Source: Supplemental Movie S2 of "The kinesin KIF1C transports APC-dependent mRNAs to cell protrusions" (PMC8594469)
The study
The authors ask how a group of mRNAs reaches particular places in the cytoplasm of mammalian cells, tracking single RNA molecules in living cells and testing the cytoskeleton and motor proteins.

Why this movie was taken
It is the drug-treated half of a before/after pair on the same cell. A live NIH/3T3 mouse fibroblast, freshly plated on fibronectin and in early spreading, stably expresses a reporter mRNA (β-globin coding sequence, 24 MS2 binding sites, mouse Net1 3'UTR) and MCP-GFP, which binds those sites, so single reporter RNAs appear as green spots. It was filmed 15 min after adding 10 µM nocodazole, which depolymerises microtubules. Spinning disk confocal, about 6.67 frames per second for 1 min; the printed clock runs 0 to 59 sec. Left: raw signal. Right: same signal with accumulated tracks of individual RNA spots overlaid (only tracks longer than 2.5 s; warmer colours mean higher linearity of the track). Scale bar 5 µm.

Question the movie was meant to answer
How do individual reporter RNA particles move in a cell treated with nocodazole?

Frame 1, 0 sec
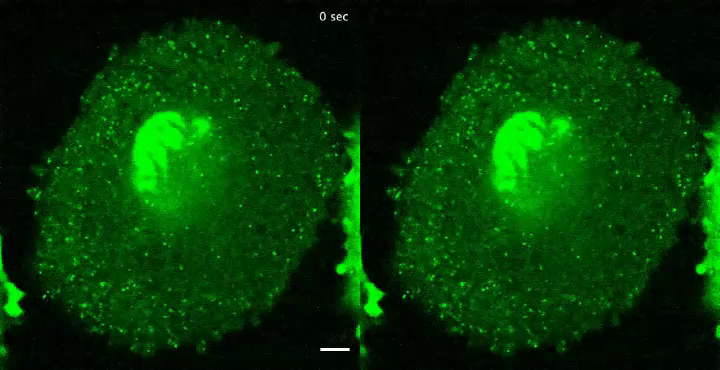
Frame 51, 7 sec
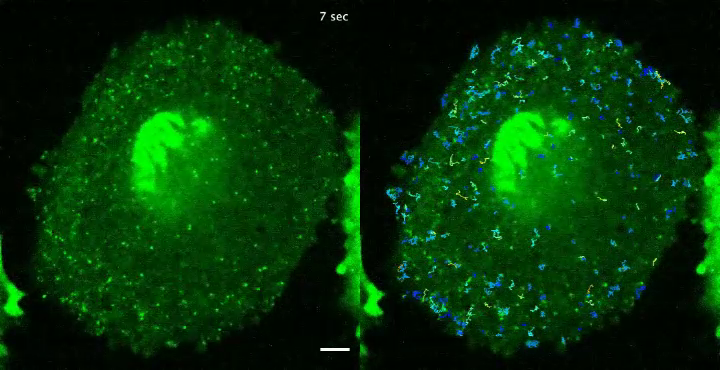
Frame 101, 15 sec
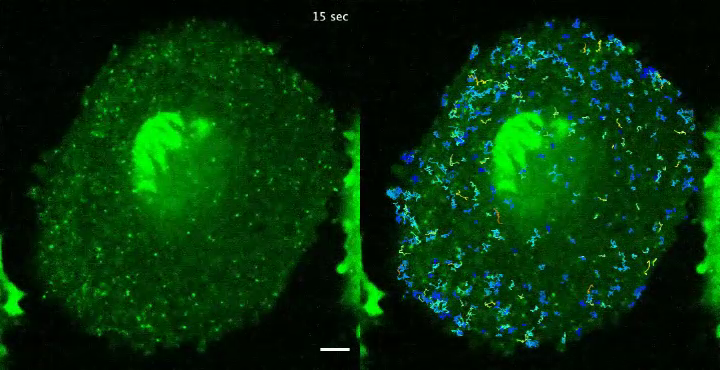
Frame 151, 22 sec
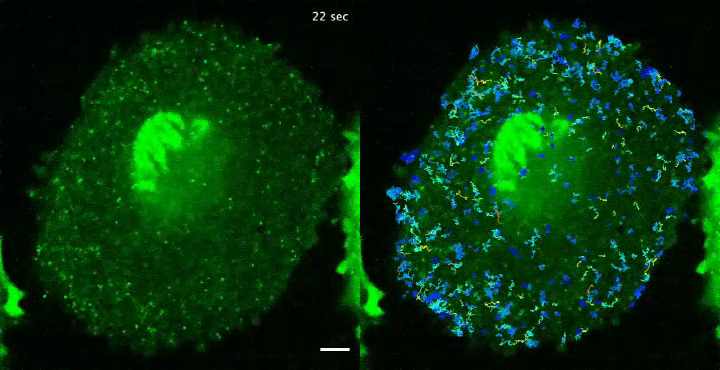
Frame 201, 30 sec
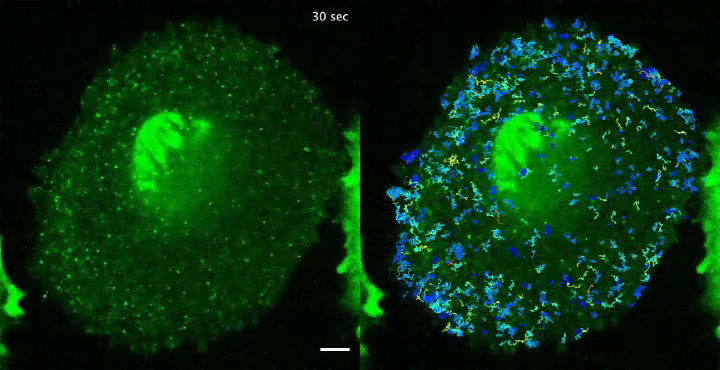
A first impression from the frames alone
Edge RNAs are released: they wander as freely as RNAs deeper in the outer cytoplasm. Tracks along the margin are wandering tangles about as wide as those several micrometres inside. The earlier notes measured a spread near 0.07 µm²/s in both zones, about eightfold faster than marginal RNAs in the pre-drug movie, with only about a tenth to a quarter of edge RNAs staying within 0.2 µm over 2.5 s. Blocking delivery alone would leave the resident edge pool immobile. This suggests microtubules, or a state that depends on them, also hold RNA at the edge. Loss of anchoring, altered contractility and exchange of the anchored pool during 15 min of drug are not separated here.

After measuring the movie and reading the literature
Immobile RNA rim disappears after microtubule loss
In the one cell filmed, most RNA spots at the edge were nearly still before the drug; 15 minutes after a microtubule-dissolving drug nearly all the still ones are gone, and the fewer spots left at the edge wander as freely as those deeper in the cell.

What is missing comes first: there is one nocodazole-treated cell, no microtubule label, no film of the 15 minutes of drug, and no vehicle movie. The pixels can show what changed, not why.

What changed is clear. Before drug, RNA spots within 2.5 µm of the edge were mostly nearly still (pooled D 0.0095 µm²/s, 551 tracks). After drug they spread at 0.078 (193 tracks), no slower than spots 5-10 µm inside at 0.062. Injected still spots are recovered as still, and shuffled frames give almost no tracks. The ratio is 8-fold pooled, but about 5-fold when brightness or late start is matched.

Two results narrow the first reader's account. First, the rise is not only at the edge: without directed tracks, deeper RNAs also sped up, from 0.036 to 0.061. The edge change is larger, but part of it may be a general loosening of the cytoplasm. Second, 'released' is not shown. Still rim spots fell from about 120 to 2 per frame, yet mobile rim spots fell too. At a strict threshold, spots beyond the rim rose by only about 7 while the rim lost 137. The wandering edge spots may be ordinary cytoplasmic RNA, with the former residents unaccounted for.

Other cells give mixed support. The rim is mostly still in S1, S4 and S5, and partly so in KIF1C-depleted S6. But untreated S3 has a mobile rim, close to the treated cell in image correlation. In that same cell after cytochalasin D the rim became stiller, so time or repeat imaging does not always free RNA; this is one pair with another drug.

The best account is that immobility at the edge needs microtubules or a state depending on them (about 65%). A direct tether (about 40%) is not separated from slow exchange after transport stops, altered contractility or cell state.

The source paper shows the dispersal in Fig 3A and rim tracks in Fig 3C, calls clusters stably anchored, and pools non-directed tracks as similar to nocodazole tracks. Fig S3 pools as well. The nearest paper opened, PMC6639073, already found that nocodazole reduces peripheral polyA granules in 3T3 cells, and PMC5638855 describes anchoring at detyrosinated microtubules. What remains new is a mobility measurement by zone in one cell. Following rim residents through drug addition in several cells, with tubulin labelled and a vehicle pair, would decide it.

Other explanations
1. Removal of the slow class, not speeding up of the same molecules. Mobile rim spots did not increase. About 85% as a description of the population data; whether residents were released, bleached, moved out of focus or degraded is untested.
2. Retention by continued KIF1C redelivery rather than a stable anchor. For: directed transport stops too; KIF1C loss reduces directed tracks and clusters (Figs 4, 5). Against: S1 rim correlation stays 0.79 at 10 s and 0.62 at 30 s, too still for rapid redelivery, though exchange over minutes is possible; slow rim tracks persist in S6 (41%, 1 cell, knockdown in that cell unverified). About 25%.
3. Altered contractility, edge shape or cytoplasm, including the general 1.7-fold speed-up inside. The outline changed (areas approximate). The known link from nocodazole to RhoA makes this live; no ROCK control. About 25%, overlapping with the main account.
4. Cell state, time or ordinary variation. S3 is the counterexample (rim D 0.041; correlation like S2). Against: same-cell comparison, and S3 to S4 went the other way. About 15%.
5. Noise, display gain, drift, linking: rejected for the main contrast, under 3%; they do affect its exact size.

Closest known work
PMC6639073 (opened, passages), nearest: nocodazole or parthenolide significantly reduces peripheral polyA granules in NIH/3T3 protrusions, even in cells of normal shape. Same: peripheral RNA accumulations need microtubules. Differs: static scoring of polyA granules, no single-RNA mobility in the passages read.
PMC5638855 (opened, passages): APC-RNPs anchored at plus ends of detyrosinated microtubules; these needed for localization 'and/or anchoring'. Same proposed mechanism; no nocodazole mobility in passages read.
PMC8594469 (source, opened): cites Mili et al. 2008 for anchoring; that paper was not found by search and not read, so priority is unsettled.
PMC8850802 (opened, no match), PMC7604621 (opened, passages, not relevant). PMC11294625 and PMC12002053 not opened (KIF1C condensates; KIF1C-CNBP).
What is left as new: a zone-resolved mobility measurement in one cell.

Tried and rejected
Rejected as main cause: noise, false tracks, linking, drift, repeated frames. Noise-level false spots in S2, from inverted images: 2.4 of 47 at the rim, 12 of 96 at 5-10 µm; in S1 the same test is spoiled by side-lobes around bright spots.
Withdrawn from my first version: 'deeper mobility unchanged', 'change confined to the outer 5 µm', and inward redistribution as good support. Also withdrawn: reading the S2 residual correlation as edge contour.
Net motion at the S2 rim during the minute was slightly outward, 0.11 +/- 0.04 µm per 2.5 s (S1 0.05 +/- 0.02), possibly track selection; no inward stream.
Not run: vehicle pair, tubulin, ROCK inhibitor, film through drug addition: no data. Movies S7-S10 not opened (limit of 5).

